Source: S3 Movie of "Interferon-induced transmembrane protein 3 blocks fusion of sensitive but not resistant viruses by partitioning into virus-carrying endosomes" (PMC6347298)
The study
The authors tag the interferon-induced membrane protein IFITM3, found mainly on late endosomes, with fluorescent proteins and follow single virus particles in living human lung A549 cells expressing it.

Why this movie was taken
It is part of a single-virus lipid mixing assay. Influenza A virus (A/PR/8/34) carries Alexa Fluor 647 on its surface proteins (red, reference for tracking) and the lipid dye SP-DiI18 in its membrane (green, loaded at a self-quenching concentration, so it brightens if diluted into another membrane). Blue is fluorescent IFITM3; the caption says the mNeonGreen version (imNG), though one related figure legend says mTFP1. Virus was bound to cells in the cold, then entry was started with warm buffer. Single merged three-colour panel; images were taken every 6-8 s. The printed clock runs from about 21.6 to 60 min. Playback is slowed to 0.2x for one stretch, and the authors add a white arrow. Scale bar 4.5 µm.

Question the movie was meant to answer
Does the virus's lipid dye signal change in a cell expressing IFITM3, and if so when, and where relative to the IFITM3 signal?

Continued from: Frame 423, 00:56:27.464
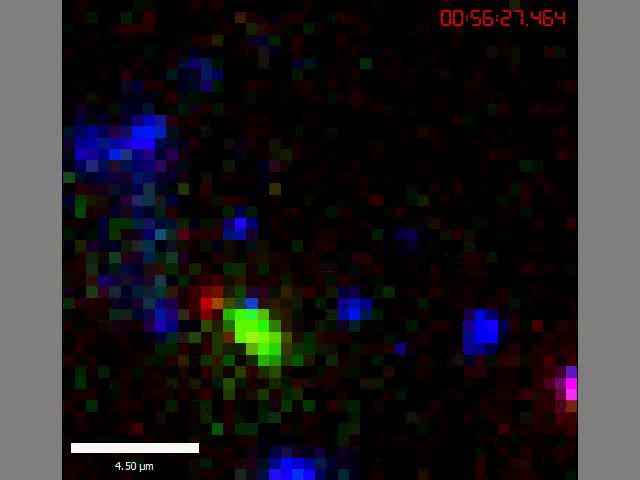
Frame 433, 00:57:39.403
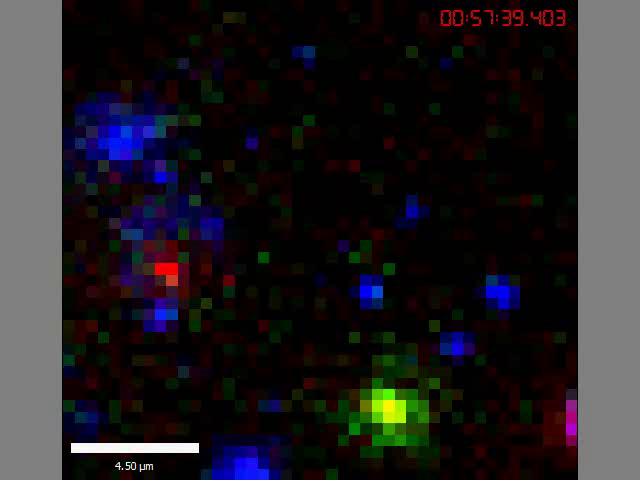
The dye-bearing endosome finishes its outward run and pauses, and the lipid-mixed virus is still in it. It covers nearly 4 µm by 56.75 min, about 0.2 µm/s, then about 1 µm in the next 6 s, and barely moves after 57.1 min, as expected if motors disengage or the endosome is tethered. Alexa 647 shares the SP-DiI18 core again, so the alternative that dye-bearing membrane had left its envelope proteins behind now looks unlikely.

The trailing Alexa 647 spot is therefore most likely the second virus. It drifts about 2 µm inward to weak IFITM3, ending roughly 9 µm away, without clear SP-DiI18. Their earlier close contact thus left no detectable lipid transfer.

SP-DiI18 stays bright with no obvious IFITM3 overlap, the nearest clear punctum being about 3 µm off. Maintaining the dequenched state evidently needs no strong IFITM3 nearby. Elsewhere, the recurring IFITM3 pair stretches out and parts again by 57.4 min.

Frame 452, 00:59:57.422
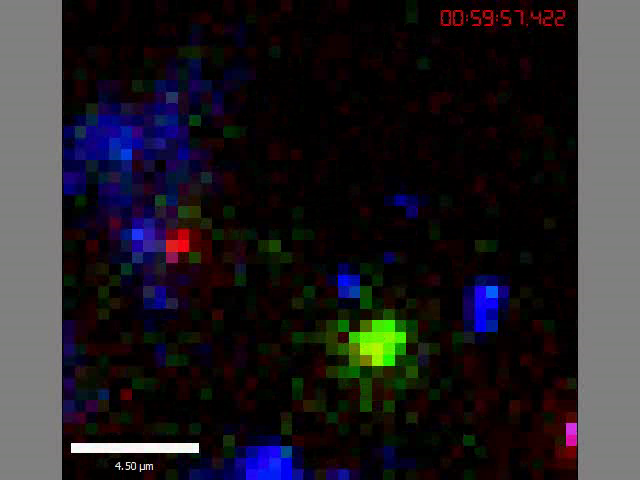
The dye-bearing endosome still moves in bursts, and contact with IFITM3 membrane again leaves no lasting dye there. Two IFITM3 puncta, probably the recurring pair, join by about 58 min, and the elongated structure touches the lipid-mixed virus's edge from 58.4 min. The virus then drifts about 2.5 µm outward in some 35 s and runs almost 5 µm back within about 18 s, near 0.27 µm/s, a reversal that fits opposing motors. By 60 min that IFITM3 structure is about 4 µm away. It stays single from 58.9 min, so fusion is possible this time, though the pair has parted before. The virus's core holds essentially no IFITM3 signal throughout.

The SP-DiI18 spot lengthens to about 2 µm at 59.3-59.6 min, then rounds up, perhaps a stretched endosome. Alexa 647 weakens modestly relative to the dye but remains along one side, so bleaching or flicker could explain this.

The second and third viruses still lack clear SP-DiI18. Overall, one virus lost its dye quenching gradually, from about 26 min and fastest around 33-35 min, with IFITM3 on or beside it, and kept its dye bright for over 20 minutes more. IFITM3 nearby evidently did not prevent lipid mixing; whether a pore opened remains untested.

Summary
Influenza virus reaches endosomes, where acid makes haemagglutinin join the viral and endosomal membranes; lipid mixing precedes or accompanies pore opening. From 21.6 to about 32.5 min one virus carried an IFITM3 signal in nearly every frame while moving, as richer IFITM3 compartments came and went. Its SP-DiI18 rose slowly from about 26 min and roughly doubled by 32.5 min with Alexa 647 level, climbed fastest at about 33-35 min, and levelled off near 40 min at about four times its starting value or more. Haemagglutinin had therefore probably begun lipid mixing. IFITM3 on the virus fell to about half during the fast rise, then association varied: strong at 39.6-41 min, weak from 51.6 min and absent after 56.5 min. Neighbouring IFITM3 compartments gained no lasting bright dye. Other Alexa 647-marked viruses came within 1.3 µm at 41.4 min and into one resolution spot at about 55 min, then parted still with little SP-DiI18. The dye-bearing endosome finally ran outward at 0.2-0.3 µm/s, as motors would carry it, and later reversed.

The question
Partly answered. The lipid dye signal rose in one virus in this IFITM3-expressing cell while its protein label stayed level, so focus and Alexa 647 bleaching do not explain it. The frames from 28.4 to 33.1 min show the slow climb, those from 33.1 to 37.2 min the fast phase, and those at 38.4, 47.5, 54.2 and 60.0 min that it lasted. IFITM3 lay on the virus during the slow climb and on or within about 2 µm of it during the fast one, so nearby IFITM3 did not prevent lipid mixing. This agrees with other work, where IFITM3 left lipid mixing intact but blocked content release (PMC3974867). Whether the receiving membrane itself contained IFITM3 is unresolved at 0.4 µm pixels, and the displayed dye is clipped at its centre, so its full rise and late small steps cannot be measured. Partial bleaching of quenched dye could contribute to the slow climb. One virus without a content marker cannot show how IFITM3 affects efficiency or pore opening.

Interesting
1. The dye rose over minutes and stayed compact. In the authors' companion movie of a vector cell, one virus's dye about doubled within a minute near 22 min, rose about threefold overall, and also stayed compact for over 30 min, so persistence is not special to IFITM3. Minutes-long dequenching was typical with and without IFITM3 in other work (PMC3974867), perhaps because an early membrane connection restricts lipid flow. Confidence is high for compactness, low for cause. Test by pairing the lipid dye with a viral content marker.

2. IFITM3 sat on the virus before lipid mixing, weakened during it, and was gone by the end. IFITM3 could be sorted away, or its endosome could have undocked. Confidence is high for the loss, low for cause. Test with correlative electron microscopy, which has found arrested virus against both limiting and intraluminal membranes of IFITM3 endosomes (PMC13098200), or with IFITM3 and Rab7 labelled together in many tracks.

3. Other Alexa 647-marked viruses overlapped IFITM3 yet showed little SP-DiI18. They may be poorly labelled, outside the cell, less acidified, or blocked before lipid mixing; in other work only about 2% of particles dequenched in A549 vector cells, and over three times as many with IFITM3 (PMC3974867), so silent viruses are expected. Confidence is high for the difference, low for cause. Test by dequenching their dye with detergent afterwards and using a pH-sensitive surface label.

